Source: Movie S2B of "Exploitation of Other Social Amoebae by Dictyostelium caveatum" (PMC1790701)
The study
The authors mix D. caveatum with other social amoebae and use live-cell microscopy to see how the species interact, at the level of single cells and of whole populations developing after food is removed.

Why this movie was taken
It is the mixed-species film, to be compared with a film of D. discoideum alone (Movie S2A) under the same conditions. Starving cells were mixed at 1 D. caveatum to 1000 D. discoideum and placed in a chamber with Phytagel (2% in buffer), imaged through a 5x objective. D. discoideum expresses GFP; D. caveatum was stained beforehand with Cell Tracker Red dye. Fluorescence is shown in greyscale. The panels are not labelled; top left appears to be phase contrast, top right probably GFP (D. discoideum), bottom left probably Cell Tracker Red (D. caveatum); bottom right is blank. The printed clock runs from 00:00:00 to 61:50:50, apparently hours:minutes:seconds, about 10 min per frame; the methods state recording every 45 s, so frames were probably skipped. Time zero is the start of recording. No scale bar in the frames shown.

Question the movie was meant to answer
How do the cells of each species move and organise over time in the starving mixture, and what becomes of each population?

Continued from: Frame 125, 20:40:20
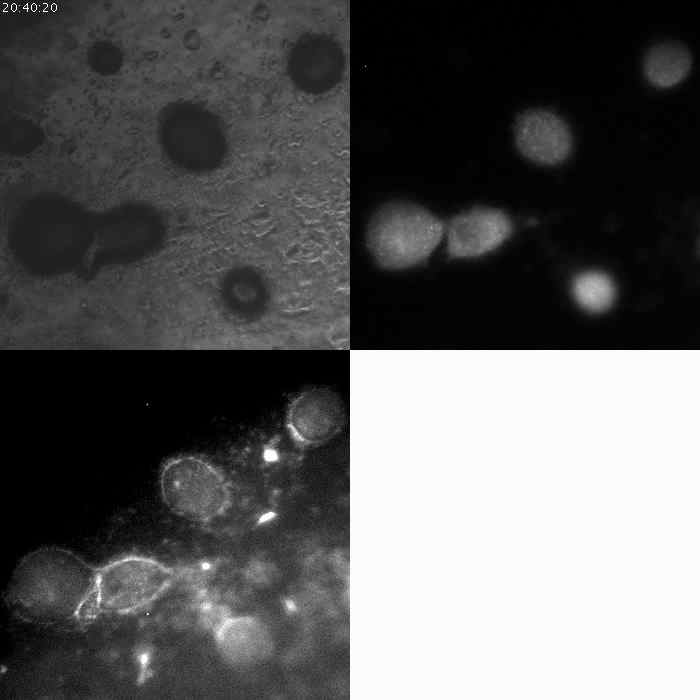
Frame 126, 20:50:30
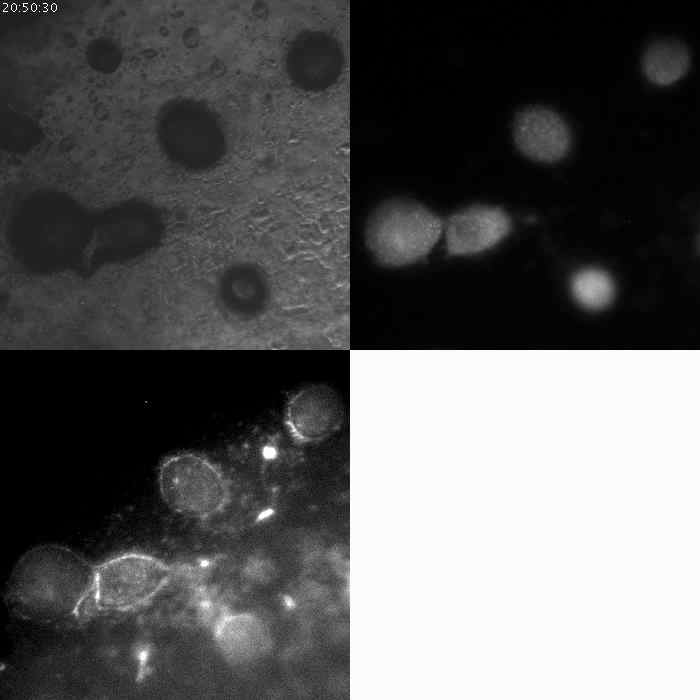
The stalled mounds do not visibly develop over these 10 minutes. Every GFP-labelled D. discoideum mass keeps its approximate shape and area, and none raises a tip. The mounds, labelled clumps and probable debris rod all shift by the same small amount, so this is stage or chamber drift, not migration.

The dye-labelled outlines, probably D. caveatum or dyed sheath, also persist. The line at the slit looks straighter and more continuous, and the streak on the upper-right mound slightly more granular, but neither change exceeds the earlier frame-to-frame variation in focus. The labelled spot in the oval mound moves only with its host, so it is held there or crawling too slowly to see. This stability says only that any feeding or cell exchange is too slow, or too small in scale, to alter whole mounds in 10 minutes. It neither shows nor excludes ingestion.

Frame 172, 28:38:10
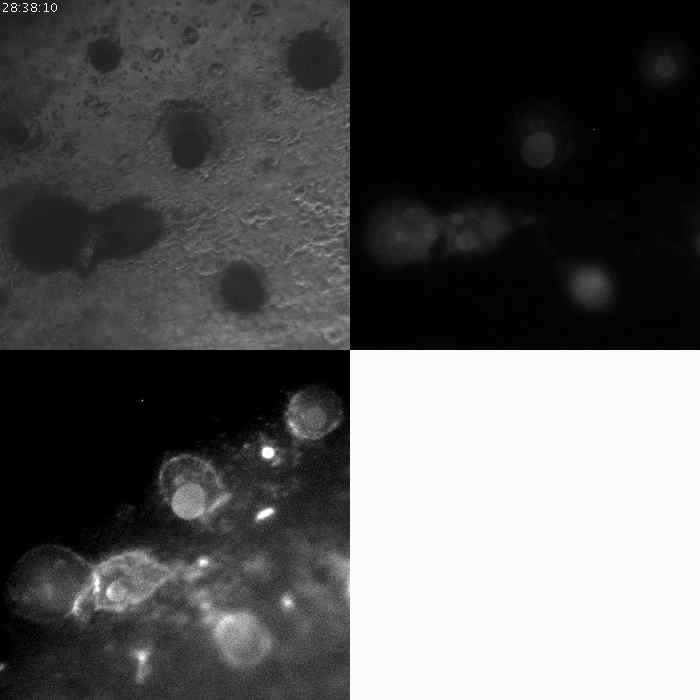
The D. discoideum mounds are failing rather than recovering: their GFP is fading while compact new structures arise within them. Between 20:50 and 28:38 each mound loses about 60-72% of its GFP, faster after about 24 h, while phase-contrast outlines hold their size until near the end. Mass persisting as host signal falls fits predators eating prey and multiplying inside, with GFP lost in acidic food vacuoles. Dye signal in the large lobe holds steady meanwhile, which argues against defocus or bleed-through, and D. discoideum alone stays bright to about 20 h (Movie S2A). Yet the fade is much alike in predator-rich and apparently predator-poor mounds, so bleaching or falling expression could contribute.

In the oval mound, a small spot appears at about 26:05 and grows into a smooth disc by 27:16. By 28:38 the mound has paled around it, so cells have probably gathered into a rising tip or early fruiting body seen end-on. Smaller discs follow in the upper-right mound and predator-rich lobe. They show in both channels, so D. caveatum, surviving hosts or both could build them; depleted GFP favours D. caveatum. The oval's thin dye outline stays behind, supporting dyed sheath, perhaps with residual cells.

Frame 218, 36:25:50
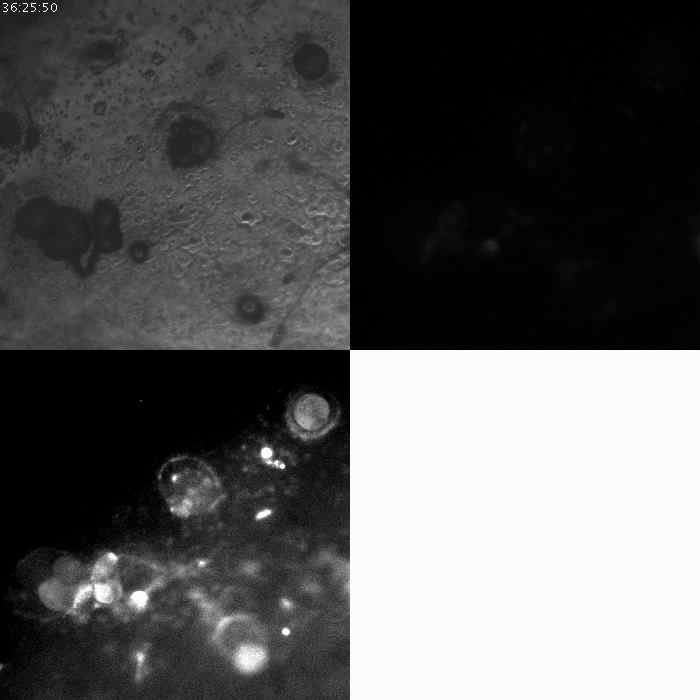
The stalled aggregates are now turning into many small multicellular structures, most likely D. caveatum developing on eaten prey. Between about 29.5 and 31.5 h the large lobe rounds into two discs, the predator-rich lobe into a stacked pair plus a bright satellite, and the lower mound gathers into a body at one end. Thin dye-labelled outlines stay behind, probably sheaths with residual cells. GFP lingers in the discs at 31 h but is nearly gone by about 34 h, while their Cell Tracker signal persists. Such selective loss disfavours defocus or bleed-through and fits digestion of the last D. discoideum, although falling expression or bleaching remains possible.

From about 32.5 h a slender process grows out of the oval mound, and by 34-35 h its cells form a head on a thin strand, probably an early fruiting body. A labelled spot rides in this head, supporting D. caveatum in it. Two other slender bodies enter from beyond the field at about 33 and 35 h and travel on, each trailing a thin strand of stalk or slime; one passes the lower mound and nears the field's edge. These groups therefore crawl while they culminate. The oval's disc loses its smooth outline after 31 h, perhaps as cells enter its process.

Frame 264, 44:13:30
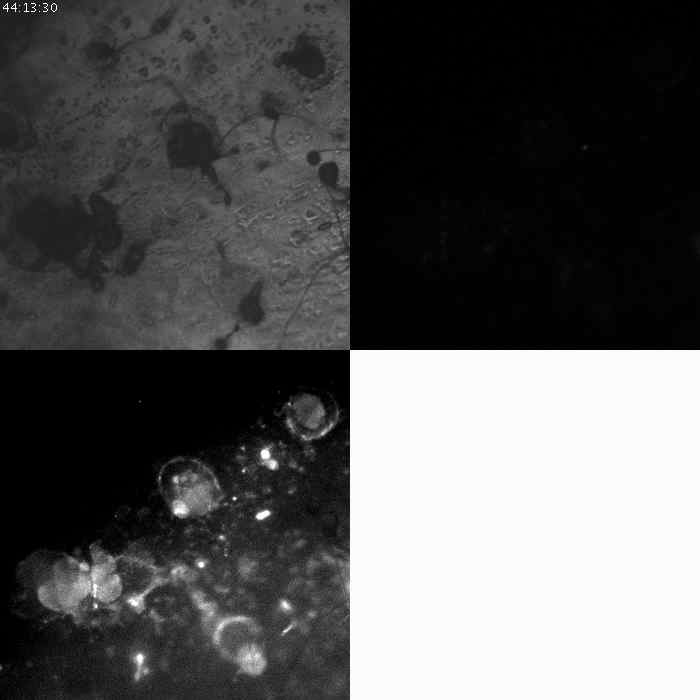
The feeding phase has largely given way to culmination: the rounded bodies, probably D. caveatum grown on digested prey, are extending into fruiting structures. The lower mound's disc develops a point by about 39 h and stretches sideways by 40 h; by about 43 h it has a thin process with a thickened end. That sequence supports reading the discs as rising tips seen end-on. The oval mound sends out several processes, the satellite elongates, and the upper-right disc becomes irregular from about 40 h.

Slender bodies from beyond the field also meet and join. Two of them touch at about 40 h and round up into neighbouring dark heads by 41 h. A larger one then reaches the lower head and fuses with it between about 41:50 and 42:10, enlarging it, so separate groups of cells can pool before they settle. The strands behind them are probably stalk.

GFP stays nearly absent, so D. discoideum has not visibly recovered. Along the oval mound's first strand, labelled specks that had moved with its head are left behind, supporting D. caveatum in it. The thickening between the two upper mounds lies on a dye clump that was there for many hours, and the right-hand heads lack bright signal, as dye diluted by division would predict; a few GFP-poor hosts remain possible.

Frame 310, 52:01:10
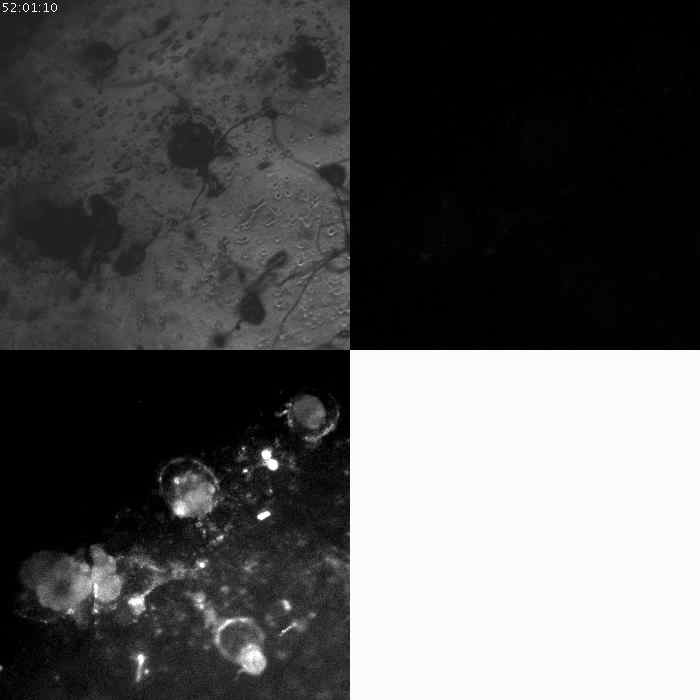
Culmination continues unevenly: some masses, probably D. caveatum grown on digested prey, still send out multicellular processes while others stay rounded. The lower mound's pointed top swells and bends over from about 45 h, then gives way to a straight, thick, finger-like extension by about 50:40, probably cells moving out as a new tip or slug-like process. By 52:01 its free end is already swollen, so a head is beginning to form. The oval mound's lower process thickens and forks by about 48 h, then shortens beside a thin, curved strand, perhaps stalk left as cells moved. The upper-right body shows a faint labelled bulge until about 48 h, then looks rounder, so extension can fail or reverse.

Of the two right-hand heads, the smaller disappears from its place between about 50:50 and 52:00, through collapse, displacement or merger, while the larger stays. The thickening between the upper mounds also shrinks, but its two bright dye-labelled bodies stay put, so these are probably residual clumps and say little about who built that structure.

GFP stays nearly absent, arguing against D. discoideum recovery.

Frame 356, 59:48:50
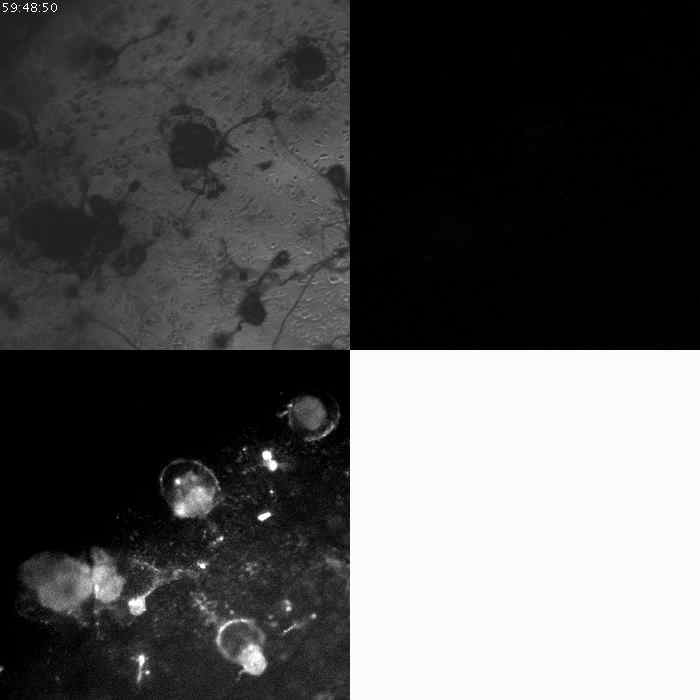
Culmination is slowing, but cells still leave some rounded bodies to form small fruiting structures. On the lower mound, the finger that already ended in a swelling at the start of this interval becomes a compact head on a slimmer neck only gradually, and then holds much the same form. Its cells have probably moved up a stalk, which in social amoebae is built by cells at the tip. Much of the mass stays at the base, so culmination there is incomplete. A second, quicker example begins on the predator-rich lobe: a blunt point at about 55-56 h draws out and by about 58.5 h carries a small dark head on a thin strand. The oval mound's forked process looks sparser, perhaps through collapse or departing cells, though focus could contribute.

GFP falls to almost nothing, so D. discoideum still shows no recovery, and D. caveatum remains the likelier builder. The bright dye clump beside the lower mound's head has lain in that place since the mounds first formed, so it does not establish the head's identity. Loose labelled haze around the mounds thins, leaving stable outlines and clumps, probably sheath and residual cells, although bleaching could contribute.

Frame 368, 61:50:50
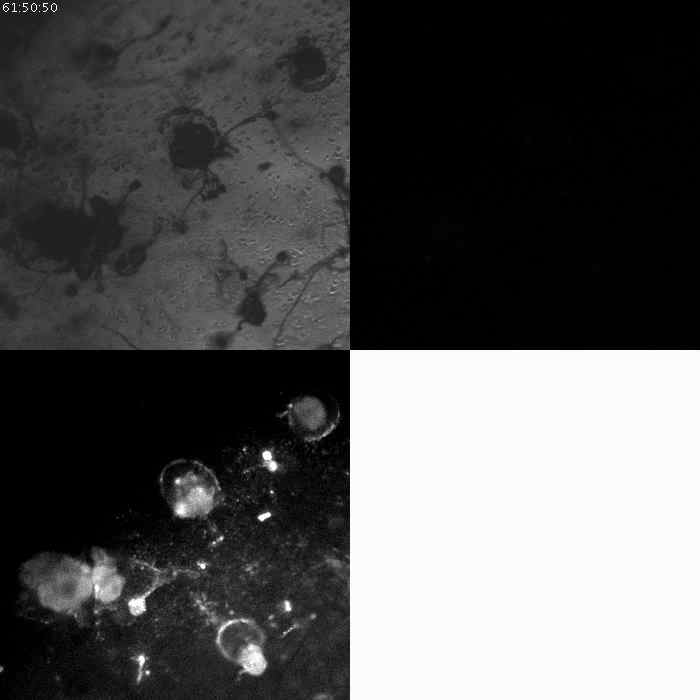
Culmination is nearly over: most structures hold their form, and only small cell masses still move. On the lower mound, the head becomes rounder and smaller and its neck thinner, gradually over two hours, as expected when the last cells climb and compact around a stalk. The large lobe's dye-labelled body keeps its shape, so nothing shows new tips rising from it and its cells may have stopped short of fruiting. The thin process with a dark head on the predator-rich lobe persists, as do the older stalks.

The dye beside the lower mound's head comes from a long-standing, stationary clump that the head only partly overlaps. Its slight brightening now is therefore weak evidence for D. caveatum in that head.

GFP stays almost absent to the end. Stalled host mounds, lost GFP and late fruiting together fit a rare predator consuming its hosts and then developing. D. discoideum alone, under the same conditions, had formed fruiting bodies within about 24 h (Movie S2A), so a slow chamber does not explain the stall. Ingestion and spores were never resolved.

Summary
Starving D. discoideum normally aggregate by relaying cAMP and then fruit. Here rare D. caveatum, known to phagocytose other amoebae, enter the same aggregates. From 00:10, dye-labelled clumps loosened into separate cells and their clouds kept spreading past 02:40. Between about 02:00 and 06:00, the mixed layer opened into lobes and bands, then broke into separate masses that carried predators along. Chemotaxis, adhesive contraction or both could drive this, and D. discoideum alone breaks up on a similar schedule (Movie S2A). The masses rounded up, then stalled without visible tips from about 10 to 26 h, whereas D. discoideum alone raises tips by about 10 h and fruits within a day. GFP ebbed from about 10 h, fell faster after about 24 h, and was nearly gone by 34 h, although mound outlines persisted until near 28 h. This fits D. caveatum multiplying on prey inside the mounds. Compact bodies appeared from 26 h. Slender processes, probably fruiting bodies, arose from about 32.5 h; some groups crawled in from outside trailing strands and fused at about 42 h. GFP never recovered. The builders were most likely D. caveatum, but ingestion, division and spores were not resolved.

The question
The movie answers this partly. It shows clearly that both populations gather into shared aggregates (03:53:50, 15:55:40), that D. discoideum stalls as mounds and its GFP disappears (15:55:40, 28:38:10, 61:50:50), and that multicellular structures arise late with almost no GFP (61:50:50). Movie S2A makes a slow chamber an unlikely cause of the stall. The likely outcome is consumption of D. discoideum and development of D. caveatum. Evidence for the builders is indirect: the rounded bodies keep Cell Tracker signal, and labelled specks moved with one growing head, but other heads lack bright dye or lie beside older clumps. The movie does not show individual cells feeding, and 10-minute sampling hides most single-cell paths. GFP loss could include falling expression or bleaching, and diluted dye cannot count predators. S2A stays bright to about 20 h but ends near 24 h, before the steepest loss here.

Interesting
First, mounds missed the time of tip formation many hours before most GFP was lost. Predators may block development before eating most prey, perhaps through a secreted factor. In the companion film S3B, prespore and prestalk reporters still switch on in mixed mounds, and its legend reports no cell rotation in most of them, so the block may fall between differentiation and tip formation. Confidence is good for the timing and low for the mechanism; testing predator-conditioned buffer or separating the species by a membrane would help.

Second, every mound lost a similar share of its GFP between 20:50 and 28:38, about 60-72%, whether it looked predator-rich or predator-poor. Few founders may suffice, or dye may miss their unlabelled descendants; a shared cause such as falling GFP expression or bleaching is the alternative. Confidence is high for the similarity and low for the cause. Genetically labelled D. caveatum and GFP-only mounds arrested under the same illumination would test this.

Third, compact bodies formed within older dye-labelled outlines, which remained as partly empty rings (28:38:10, 61:50:50). D. caveatum may sort out and build new structures while abandoning a sheath made with the host. Confidence is high for the rings, moderate for sheath. Cellulose staining, confocal imaging and genotyping of spores would test both.

